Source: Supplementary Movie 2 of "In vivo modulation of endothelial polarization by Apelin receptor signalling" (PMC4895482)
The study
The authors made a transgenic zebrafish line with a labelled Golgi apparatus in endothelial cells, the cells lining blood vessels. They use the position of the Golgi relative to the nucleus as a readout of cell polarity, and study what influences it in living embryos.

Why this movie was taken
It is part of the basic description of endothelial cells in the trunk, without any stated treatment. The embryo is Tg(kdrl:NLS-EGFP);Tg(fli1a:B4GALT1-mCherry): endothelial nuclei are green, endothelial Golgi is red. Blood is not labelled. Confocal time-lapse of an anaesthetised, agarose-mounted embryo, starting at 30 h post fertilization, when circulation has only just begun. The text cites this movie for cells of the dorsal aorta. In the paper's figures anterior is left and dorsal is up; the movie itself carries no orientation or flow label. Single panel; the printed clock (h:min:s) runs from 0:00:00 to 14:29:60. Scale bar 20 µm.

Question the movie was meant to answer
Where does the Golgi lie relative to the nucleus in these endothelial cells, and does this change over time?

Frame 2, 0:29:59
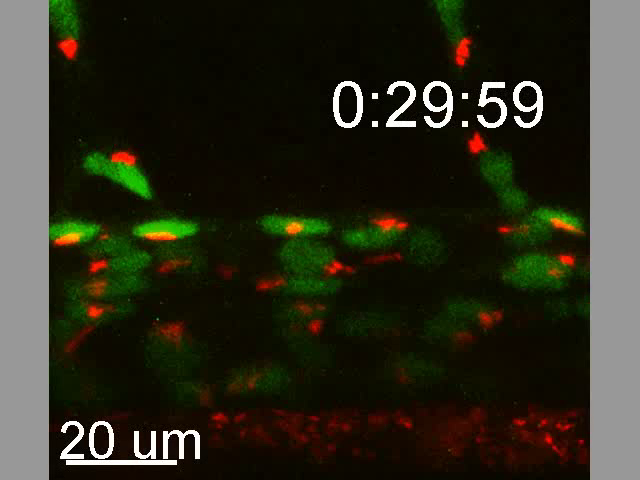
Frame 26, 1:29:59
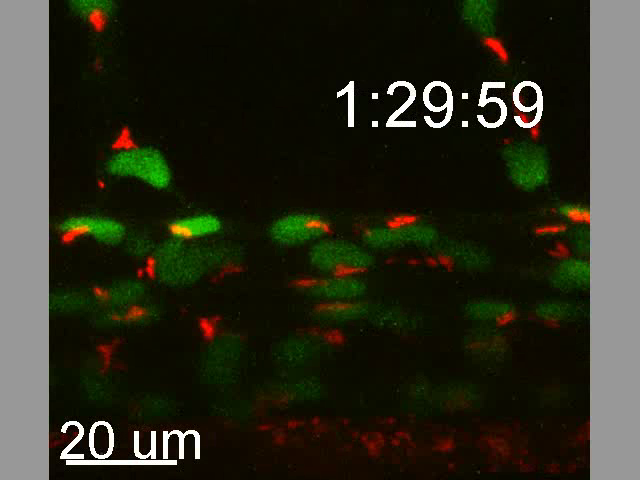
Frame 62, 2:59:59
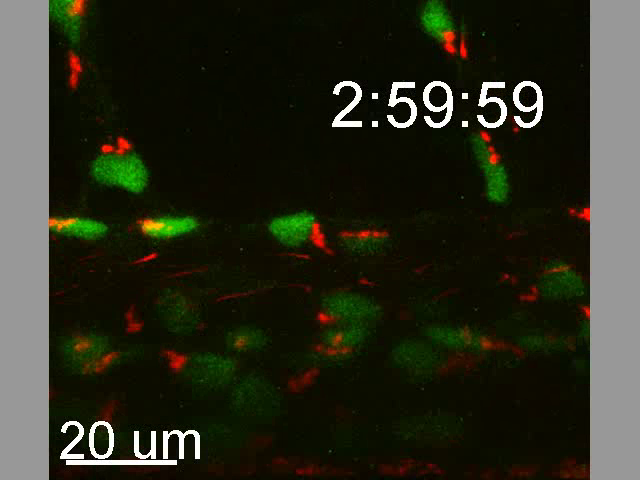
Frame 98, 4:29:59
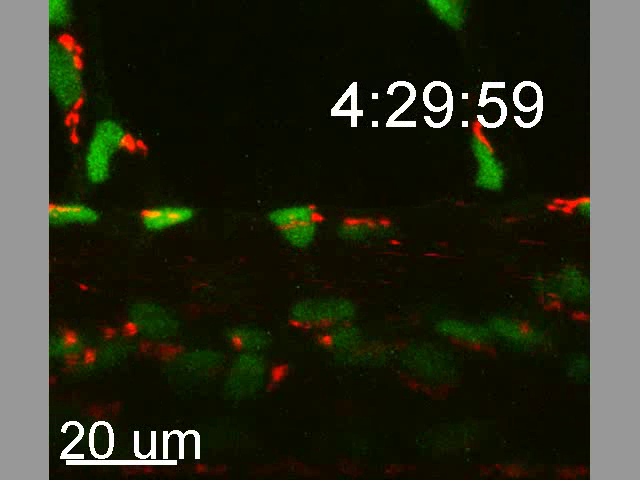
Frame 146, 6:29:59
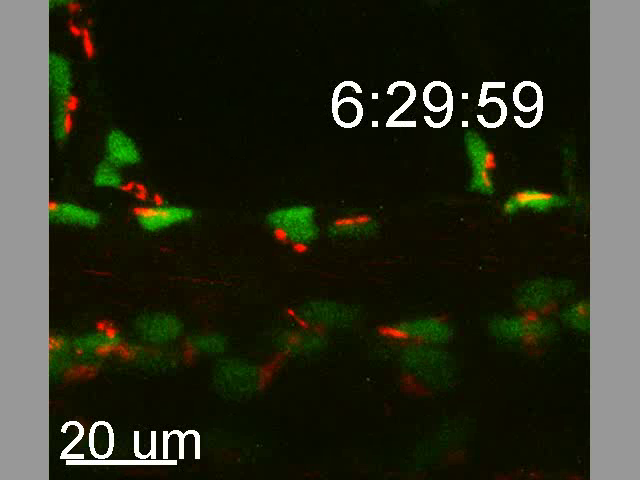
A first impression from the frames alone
Golgi moves from the lumen-facing to the abluminal side of both anterior roof nuclei as the aortic lumen opens. Frames: from 0:29:59 to 1:29:59 both cells carry the Golgi on or toward the ventral side of the nucleus. By 1:59:59 the first cell's Golgi is on the dorsal side. The second's passes over the nucleus and reaches the dorsal-anterior edge by about 2:59:59 to 3:29:59. Both then stay dorsal through about 6:00, and the second does so to the end. The fifth roof cell's Golgi is also mostly dorsal once trackable. The nearly nucleus-free strip, probably the lumen, appears over the same period. The notes followed only the anterior-posterior axis, so this radial axis was missed, and it is steadier than the anterior-posterior one. Inference: apicobasal polarity or lumen pressure may set the radial Golgi position before flow sets any axial one. The third cell is an exception, because its Golgi crosses the luminal side at about 6:00 to 6:30. Some floor cells also carry the Golgi dorsally, which for them is the luminal side, so the common cue could be dorsal rather than abluminal.

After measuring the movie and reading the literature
Golgi shifts dorsally in some aortic roof cells
Around the time blood flow starts in one zebrafish embryo, the Golgi of two of five cells in the aorta's roof (a third is probable) shifts in side view from the lower to the upper edge of the nucleus, but the other two cells and the one comparable cell in another movie do not, so no general lumen-driven rule is supported.

The first reader saw the Golgi of two roof cells of the dorsal aorta move from the lumen-facing to the outer side of the nucleus while the aorta opened. What decides whether this is a radial polarity, namely 3D data, an apical marker and a no-flow control, cannot be had from these projected movies. The one repeat test available, a roof cell in Movie 3, came out against it.

The movement itself exists in 2 of 5 roof cells. Among 30 real time points, cell 1's Golgi sits 7, 5 and 3 px ventral of the nuclear centre at 0.5, 1.0 and 1.5 h, and 4-8 px dorsal from 2 to 6.5 h. Cell 2 goes more slowly, from +7 px at 0-0.5 h, through the middle at 2-2.5 h, to -4 px at 3.5 h. One pixel is 0.18 µm, so the shift is about 2 µm. A third cell at the image edge probably does the same by 2 h. Over these hours the zone under the roof empties of nuclei, from 22% coverage at 1.5 h to 4% at 3 h.

The general reading does not hold. Cell 1's Golgi is already dorsal in the first image, so its course is dorsal, ventral, dorsal. Cell 4 is dorsal from the start and cell 3 wanders, crossing its luminal side at 6-6.5 h. Movie 3's roof cell stays mainly ventral for hours with streaks in its lumen. Movie 1's roof cells are mixed, and Movie 4's mature roof cell is dorsal throughout.

The order of events also fails. The paper dates vigorous flow to 1:30, in an aorta already outlined and holding stationary blood cells at 1:00, and both cells were anterior while still ventral. Against a simple flow trigger, cell 2 had begun to move by 1.0 h.

Geometry limits the reading. A Golgi on the flank of a narrow, curved tube also looks ventral in side view. The nuclei stay equally thin during the flip, which argues against a large roll. After 7 h cell 2's nucleus becomes broad and dim, as if turned onto the side wall, so its late dorsal position is partly another axis.

I favour variable Golgi repositioning around flow onset; its cause is untested. The source reports luminal Golgi during lumen formation, draws it in the aorta before flow, shows dorsal Golgi in two further roof cells without comment, and scores only the flow axis. Related work covers the bulging nucleus under flow and centrosomes in sprouts. What remains is a modest lead from two or three cells.

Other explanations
1. Apicobasal/lumen-opening cue (first reader): about 0.08. For: timing in 2-3 of 5 cells. Against: cell 1 dorsal before opening, cell 4 dorsal throughout, cell 3 crosses the luminal side at 6-6.5 h, Movie 3's cell stays ventral in most frames with streaks in its lumen by about 4 h.
2. Projection geometry: about 0.25. A Golgi on the flank of a narrow curved tube looks 'ventral', and the offset shrinks as the tube widens or the cell slides. For: source renderings of roof cells show the Golgi on the viewer-facing side; the Golgi overlaps the nucleus in projection (0.7-1.0 for cell 2); field jump of about 25 by 20 px at 0-0.5 h. Against: cells 1 and 2 stay equally thin (18-25 px) through the flip, so a large roll is unlikely. Not excluded.
3. Channel misregistration or display artefact: below 0.03; neighbours show opposite signs in one image.
4. A common 'dorsal' cue: about 0.05. Cells below the roof show no consistent dorsal bias (mean dy -5 to +7, sd 4-14, n 3-8 per time; crude segmentation). In Movie 4 the two floor cells lie at -4.5 to -1.4 and -3.3 to +3.2, the roof cell at -4.4 to -8.0; the first floor cell leans slightly dorsal, which is mildly for this rival.

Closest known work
Nearest: PMC4895482 (opened), the source: luminal Golgi in a lumenizing ISV, luminal Golgi drawn in the aorta before flow, dorsal Golgi pictured in roof cells, no abluminal shift stated. PMC3798183 (opened in passages): the endothelial nucleus bulges on the apical side and drag displaces it downstream, leaving Golgi/MTOC upstream; same displacement of Golgi relative to a bulging nucleus, but planar axis and in vitro. PMC7524686 (opened in passages): in lumenized HUVEC sprouts normal centrosomes are apical; same axis, different organelle, no basal move. PMC11392406 and PMC8085226 (abstract only): aortic cell shape and mechanics, no Golgi in the abstract. Eight searches returned no paper describing a luminal-to-abluminal Golgi shift at aortic flow onset. Left as new: only a projected ventral-to-dorsal shift, measured in 2 of 5 cells (3 with the probable one) of one embryo.

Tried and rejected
Channel offset (rejected: opposite signs in the same image). Large roll of the flipping nuclei (thickness unchanged, so disfavoured, not excluded). Automatic tracking of cells 1 and 5 merged with the grey side bar and was replaced by masked, position-seeded measurement. At the lowest threshold cell 2 merged with a neighbour at 1.0-1.5 h (thickness 46 and 31 px; dy +0.9 and -1.4 instead of +2.3 and +3.9); higher thresholds used. In Movie 3 the centroid measure is slightly dorsal at steps 7, 9 and 10 (-0.5, -1.2, -1.8) and the local-midline measure at steps 12, 13 and 17 (-0.5, -2.4, -2.9); the outline is 38-53 px thick there and merges with the neighbour below. Clean thin steps (27-31 px) give +5.5 to +9.5. Streak counting was too coarse for flow onset, so the source figure's 1:30 was used.

